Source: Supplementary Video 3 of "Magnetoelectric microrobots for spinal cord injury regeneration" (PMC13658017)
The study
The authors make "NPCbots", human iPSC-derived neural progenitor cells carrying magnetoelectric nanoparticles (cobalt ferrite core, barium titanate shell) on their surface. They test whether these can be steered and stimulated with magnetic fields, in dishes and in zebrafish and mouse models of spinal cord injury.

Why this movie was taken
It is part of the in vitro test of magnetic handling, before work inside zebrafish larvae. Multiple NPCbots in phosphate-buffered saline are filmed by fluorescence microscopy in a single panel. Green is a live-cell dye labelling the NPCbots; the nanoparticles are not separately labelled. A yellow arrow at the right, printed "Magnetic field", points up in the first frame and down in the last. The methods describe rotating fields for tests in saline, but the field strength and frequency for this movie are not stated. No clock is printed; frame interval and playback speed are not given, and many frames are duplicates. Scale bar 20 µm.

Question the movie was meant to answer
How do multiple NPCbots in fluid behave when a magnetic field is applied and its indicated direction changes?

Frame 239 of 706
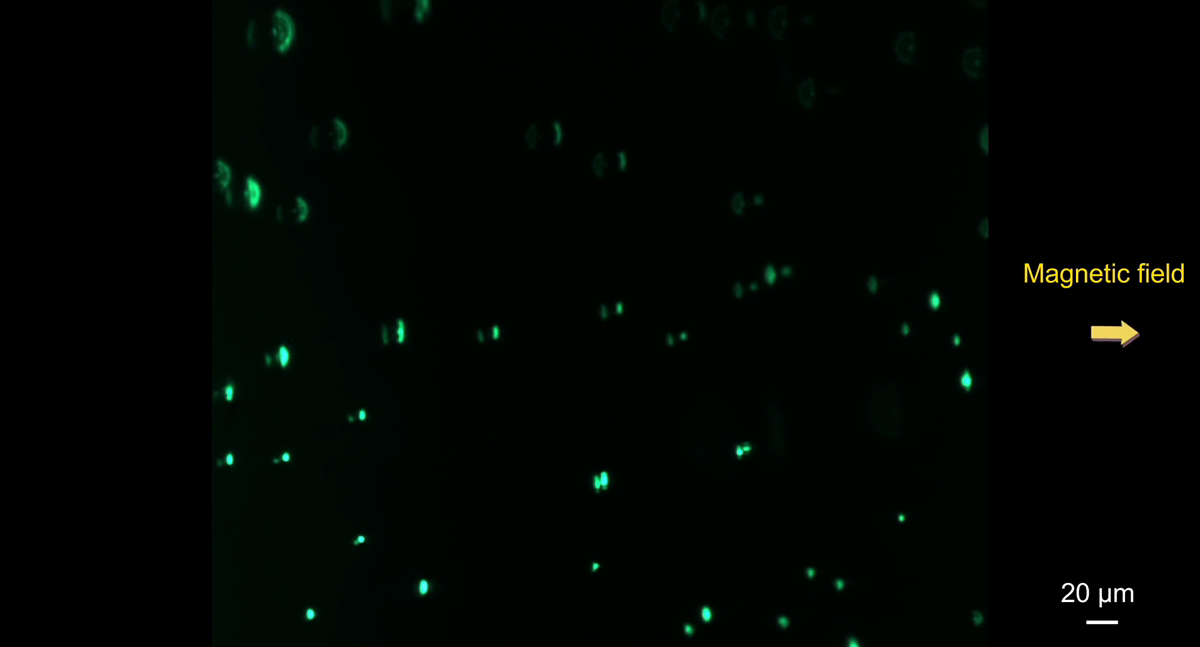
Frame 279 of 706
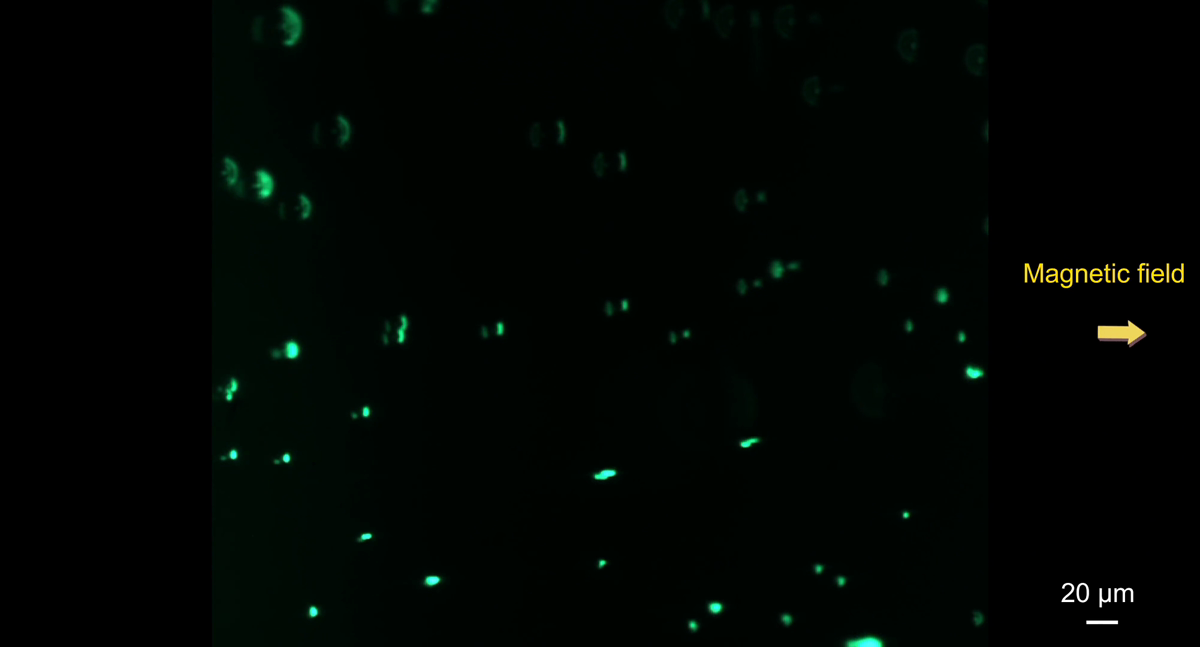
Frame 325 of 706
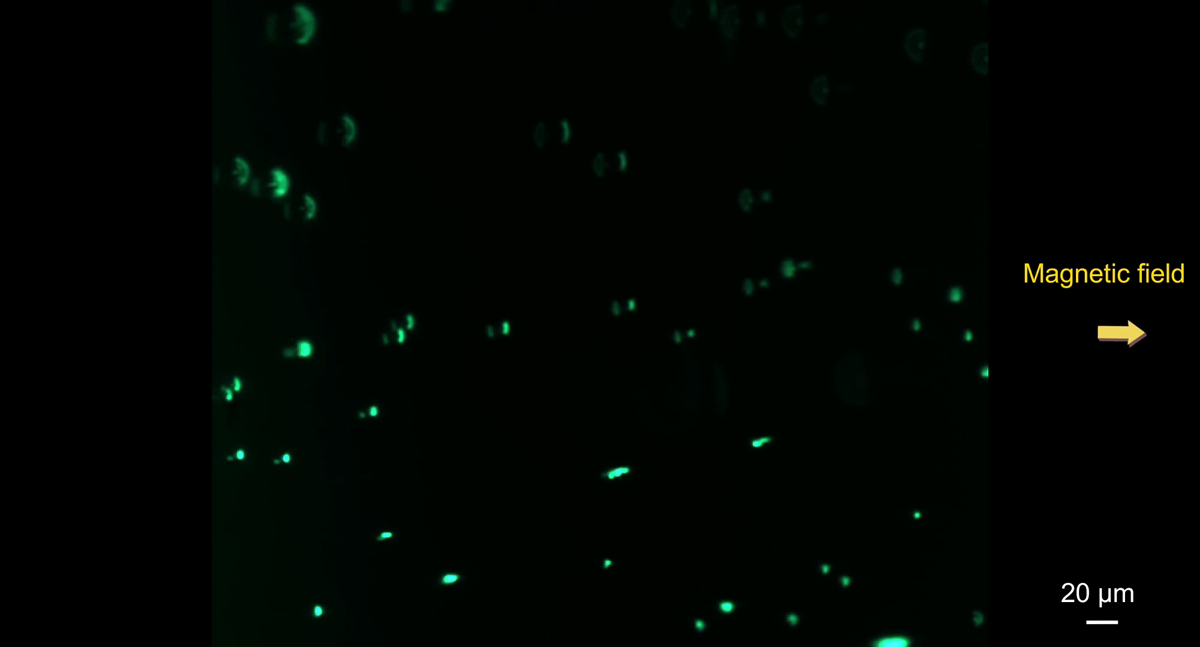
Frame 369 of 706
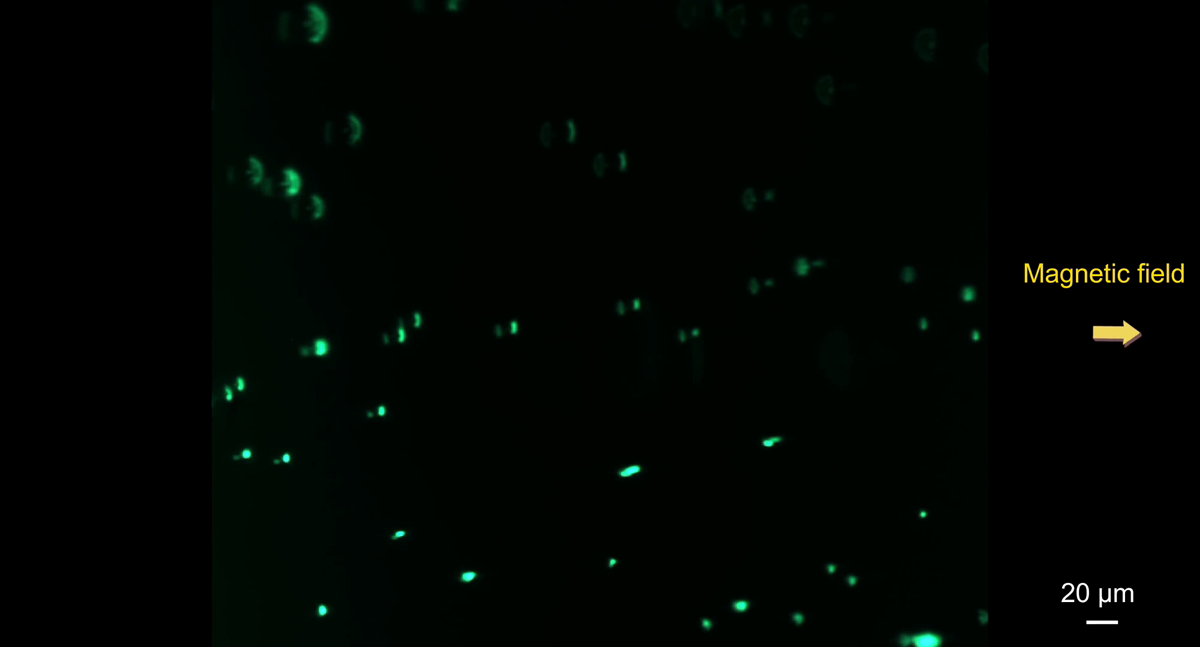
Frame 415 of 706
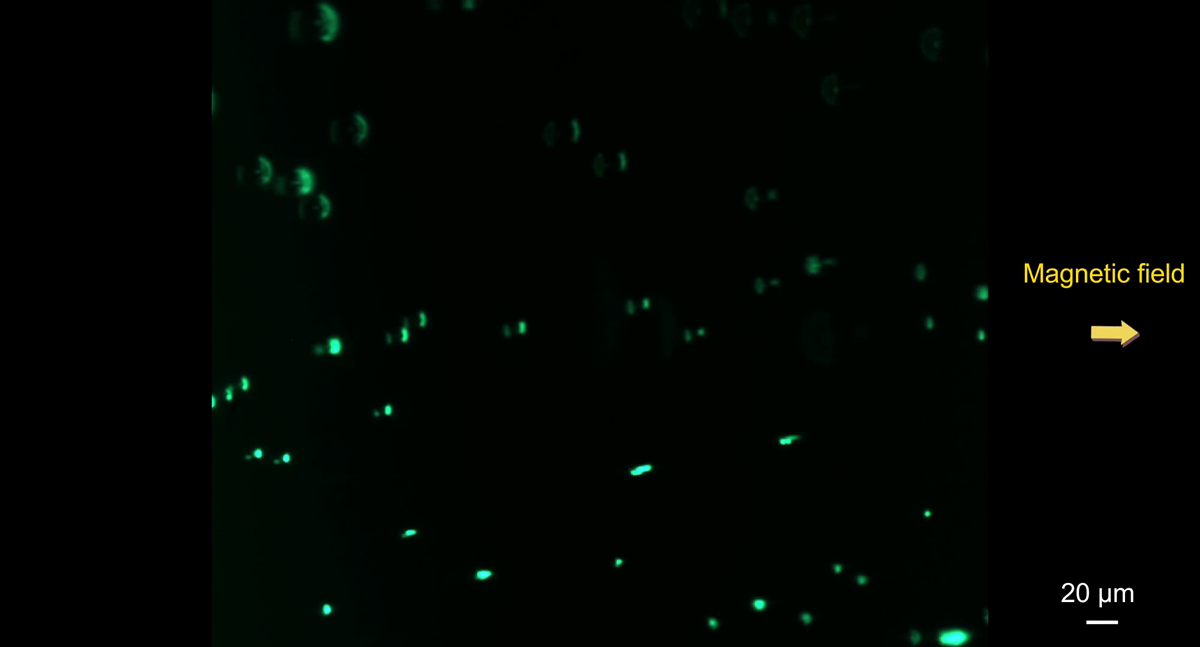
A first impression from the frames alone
Each lobe of a joined cluster appears to pivot separately when the field turns, so the cluster does not rotate as one rigid body. Seen: at 239 two upright lobes stand side by side. By 253 they lie end to end along the sideways field. After the later turn (589-626) they stand upright and side by side again. A rigid 90-degree rotation of two side-by-side upright lobes should give two stacked horizontal lobes, not an end-to-end body, so the line joining the lobes seems to stay put while each lobe turns. Inference: each cell carries its own magnetic axis and the contact acts as a hinge or sliding joint. That would load the contact in shear at every turn and could explain why clusters fail there. Focus change, or lobes overlapping in depth, could mimic this.

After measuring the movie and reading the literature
The hinged cell pair is a double image
The two "cells" that seem to pivot separately are very probably two offset images of one elongated body, because the microscope doubled most objects in the same zone of the picture, while the real body simply turns with the magnetic field.

No raw, 3D or two-colour recording exists to settle the optics, so the cause of the doubling is inferred. What is seen is enough to reject the hinge as the likely reading.

The reader saw the outlines correctly. In one cluster near the centre, two upright lobes stand side by side until frame 247, lie end to end from 249, and stand side by side again from 579. The line between them stays put, about (7,-3) pixels.

The rest of the field explains why. Between y 270 and 485, 18 of 26 spots in frame 201, 18 of 27 in 369 and 22 of 30 in 641 have a partner at one common, position-dependent vector. With that vector rotated, none do. The vector was fitted partly on the same pairs, so following them is the stronger test: 5 of 5 isolated pairs keep their line through field up, right, left and down. Their gap changes with position; in 4 of 4 objects that moved, it shrank lower in the field. Defocused objects at the top are pairs of opposite-facing half-discs, as if two halves of the lens aperture made separate images.

The cluster behaves likewise. It looks single low in the field, opens as it climbs, and begins to close as it descends. The piece it releases near frame 445 is also a pair, with nearly the same vector. When one fixed echo is removed, a single bar remains: 94 degrees in frame 247, 12 in 249, 1 in 279, 90 in 595. Turned by 90 degrees and echoed, it matches later frames at 0.949-0.975, against 0.64-0.77 for the raw picture. An almost undoubled object lower down simply turns as one body.

Some measurements go against this. Eight or nine spots per frame lack a partner, mostly at the right edge, where doubling should be visible by height alone. The fit is 2-3 pixels short at the cluster, and the brightness ratio of its lobes drifts from 0.18 to 0.67. The echo test cannot by itself exclude two similar bars turning in place. One small object does not turn visibly.

So one body, or a compact clump, very probably turns with the field and is seen twice. No shear at a cell contact can be read from it. The paper's text and all supplementary legends describe steering only; the image of Extended Data Fig. 1 was unavailable. The nearest opened paper, on rolling two-sphere bodies, leaves nothing biological here as new.

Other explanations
1. Two real cells hinged or sliding, each with its own magnetic axis (about 4%). For: the outlines alone fit, and the echo model has the same geometry. Against: 5 of 5 isolated pairs hold the same fixed line, and the common vector is found in 18/26, 18/27 and 22/30 spots with 0 in controls.
2. Rigid rotation of a two-lobed body (about 1%). Against: 0.64-0.77 at 90 degrees versus 0.949-0.975. For: 577->595 and 577->579 fit at 0.93 and 0.96 with almost no rotation, because the body is already rounded at 577.
3. Rearrangement inside the one real body, such as a loose clump re-forming along the field (about 15%, as an addition to the artefact). For: bar length differs (14.6 px at 247, 11.1 at 595) and a piece leaves near 445. Against: a simple turn already explains most of the image.
4. Frame blending or trails. May explain the faint tails at 235-253; cannot explain pairs with one vector in four field states.
5. Simple blur without splitting. Would not give displaced opposite half-discs.

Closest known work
Nearest opened: PMC9321327 (passages). Joined alginate microspheres containing iron oxide roll in a rotating field and try to align to a new dipole orientation. Same: a two-lobed magnetic body rolled and steered. Differs: a made two-particle body, not cells, and no double image.
PMC7615227 (passages): magnetic-particle-loaded stem cells steered with an MFG100 system. Same: cell microrobots in a rotating field. Differs: nothing on lobes turning in the passages read.
Not opened, abstract openings only: PMC8061375 (two-link nanoswimmers with engineered hinges); PMC5390298 (double-helix point spread function).
Left as new: nothing biological. Only a caution about doubling in this video.

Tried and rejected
A check printed nothing; redone as checks. Strip autocorrelation gave a stable (14-16, -4 to -6) px peak at y 270-380, weak peaks near (25, -5) at y 110-230 in three frames and only zero-height peaks elsewhere; its vertical control was as high or higher in most strips, so it is not used. Deconvolution failed on a parameter name and was rewritten. The pair-tracking run stopped after two objects; the other three were done in a check. Object B was lost at the right edge; object E stayed near 90 degrees throughout, so not every object visibly turns.

